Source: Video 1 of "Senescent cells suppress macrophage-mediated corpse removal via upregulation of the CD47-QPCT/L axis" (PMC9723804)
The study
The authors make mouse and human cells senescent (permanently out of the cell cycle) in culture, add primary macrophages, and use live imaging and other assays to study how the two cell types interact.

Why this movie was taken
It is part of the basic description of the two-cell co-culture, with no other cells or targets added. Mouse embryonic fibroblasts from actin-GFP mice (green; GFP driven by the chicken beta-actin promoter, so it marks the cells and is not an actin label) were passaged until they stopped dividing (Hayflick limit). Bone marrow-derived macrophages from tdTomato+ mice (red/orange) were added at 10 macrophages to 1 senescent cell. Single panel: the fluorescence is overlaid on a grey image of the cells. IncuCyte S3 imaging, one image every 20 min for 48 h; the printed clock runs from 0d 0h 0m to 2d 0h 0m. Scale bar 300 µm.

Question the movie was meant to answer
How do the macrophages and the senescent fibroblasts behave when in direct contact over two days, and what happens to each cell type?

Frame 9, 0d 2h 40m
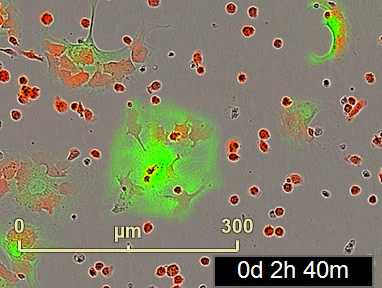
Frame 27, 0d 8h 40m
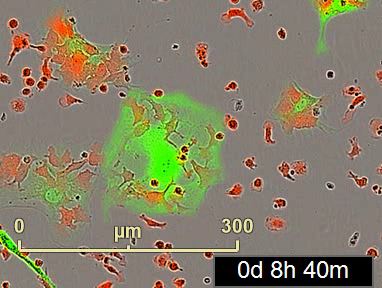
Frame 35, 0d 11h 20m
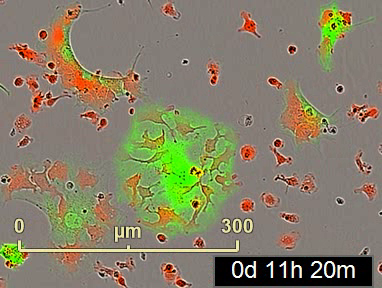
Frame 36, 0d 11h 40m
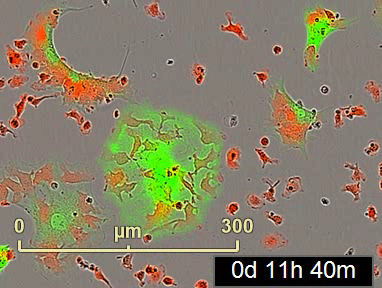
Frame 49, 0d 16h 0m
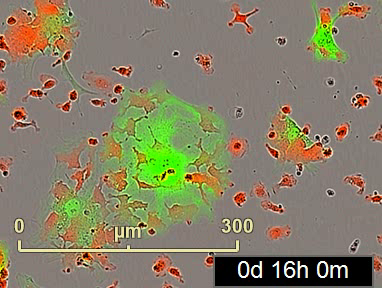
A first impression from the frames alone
A fibroblast-covered niche appears to set macrophage shape. Seen: macrophages become broad, thin, angular and halo-free within GFP-positive lamellae within about an hour, while most on bare substrate stay round. One enters at the central cell's right margin and flattens in view (frames 52-57). Cells crossing an edge look broad inside and narrow or dark outside, and many narrow within 20 min of exposure. Inference: macrophages wedge between fibroblast and dish, where confinement or local adhesion flattens them. Known: confinement can alter macrophage gene expression and phagocytosis, so a covered population could differ functionally. Exceptions remain: some exposed cells stay broad, and one rounds under apparent cover.

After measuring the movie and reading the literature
Macrophages seem to slip under fibroblasts and flatten
In this one field, macrophages meeting the thin skirt of an old, non-dividing fibroblast appear to crawl beneath it and become broad and flat, while cells seen on top stay round; of 16 macrophages uncovered when a fibroblast pulled away, 11 became narrow or compact and 5 did not.

The tests that would settle this cannot be run: there is no depth series, inert cover, cell-free matrix, cycling-fibroblast control or second movie. Everything comes from one field, with events scored by eye.

What is seen: during roughly the first day, macrophages within a fibroblast's thin skirt are broad, angular and nearly halo-free, while those on bare dish are mostly round, dark and haloed. At frames 6-10 the local contrast of red pixels is 23 inside fibroblasts and 43 outside; by the last hours the two are equal. Green overlay does not create this, since six outlined round cells over the same green fibroblast keep their halos.

What is inferred: the flat cells lie underneath. In 5 of 5 scored entries, on two fibroblasts, a haloed body remained at the margin while a flat sheet formed inside. In 4 of 4 cases, a round cell resting over the central fibroblast stayed round. I put the under-position at about 80%. Later compact, haloed cells within the green area are an unresolved exception.

The causal claim, that cover itself sets shape, came out mixed. Of 16 macrophages exposed by retreating fibroblasts, 11 became narrow or compact, 10 of them within one frame, and 5 did not. When the lower-left fibroblast rounded up at frame 107, 4 of 4 narrowed, one without a visible tether; at the hole in the central cell only 1 of 4 did, and late; elsewhere 6 of 8 did. Seven of the 11 were still tethered or partly covered, so pulling is a serious alternative, and the 5 that stayed broad fit flattening by matrix left on the dish. I put confinement as main cause at about 45%.

The authors describe macrophages moving 'over and around' the cells. Fig. 2B shows both shapes without comment; Figs 4, 8, 9, S1 and S3 give no side view of this pairing. The nearest known work that I opened shows T cells flattening beneath endothelium with the same optical change. What remains new is a macrophage and single-fibroblast example, lacking depth proof.

No function was measured. That hidden macrophages cannot reach added corpses is speculation, and Fig. 8C argues against it: removing fibroblast CD47 restores uptake. A confocal side view, with corpse uptake scored separately for covered and uncovered macrophages, would decide both points.

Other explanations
(1) Spread on the upper surface (the paper says 'over'): about 15%. For: projection image. Against: 4 of 4 haloed cells on top stay round; 5 of 5 entries begin at the margin.
(2) Fibroblast-made matrix on the dish flattens the cells, no cover needed: about 20% as main cause. For: 5 of 16 exposed cells do not narrow. Against: 4 of 4 narrow at frame 107 on just-vacated ground, one of them with no visible tether.
(3) Adhesion to the lamella's underside, with narrowing on exit caused by pulling: about 25%. For: 7 of 11 narrowed cells still attached or partly covered. Against: 4 free cells also narrow or compact.
(4) Macrophages fill holes through the lamella: about 5%. For: GFP signal lower inside 10 of 16 footprints. Against: higher in 5, equal in 1; the colour blend makes this unreliable.
(5) Green overlay hides halos: excluded, 6 of 6 outlined round cells in the green area keep theirs.
Rivals 2, 3 and confinement concern cause and can coexist with position.

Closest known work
Nearest, opened: PMC5810271. T cells beneath an endothelial monolayer flatten, cover a larger projected area and lose their edge shadow, attributed to tight confinement, with contact imaging proving position. Same: under-position, flattening, optical signature. Left as new here: macrophages under single senescent fibroblasts, entry at a free margin, and uncovering (16 scored cells) in the same field, without depth proof.
PMC9723804 (source, opened): same movie, 'over and around'.
Abstract or opening only: PMC11498225 and PMC6478854 (macrophage-fibroblast mechanics); PMC10694489 (patterned macrophages).
Opened by keyword only, no match: PMC4768090, PMC12384364. PMC9827511 commentary unavailable.
Memory only, untested: pseudoemperipolesis and cobblestone areas under stromal cells.

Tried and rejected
Lower GFP over macrophages as proof of depth: 10 of 16 lower, 5 higher, 1 equal, and confounded by the colour blend. Automatic outlines of covered cells: borders too faint, rim false positives; replaced by hand outlines. A two-day-long shape difference: gone in the last hours, so the claim is limited to about the first day plus scored events. 'Most touching macrophages are underneath': not counted, withdrawn. 'Exposed cells narrow within 20 min' as a rule: only 10 of 16, withdrawn. Ten literature searches found no macrophage-under-fibroblast paper, but they reach titles and abstracts only.

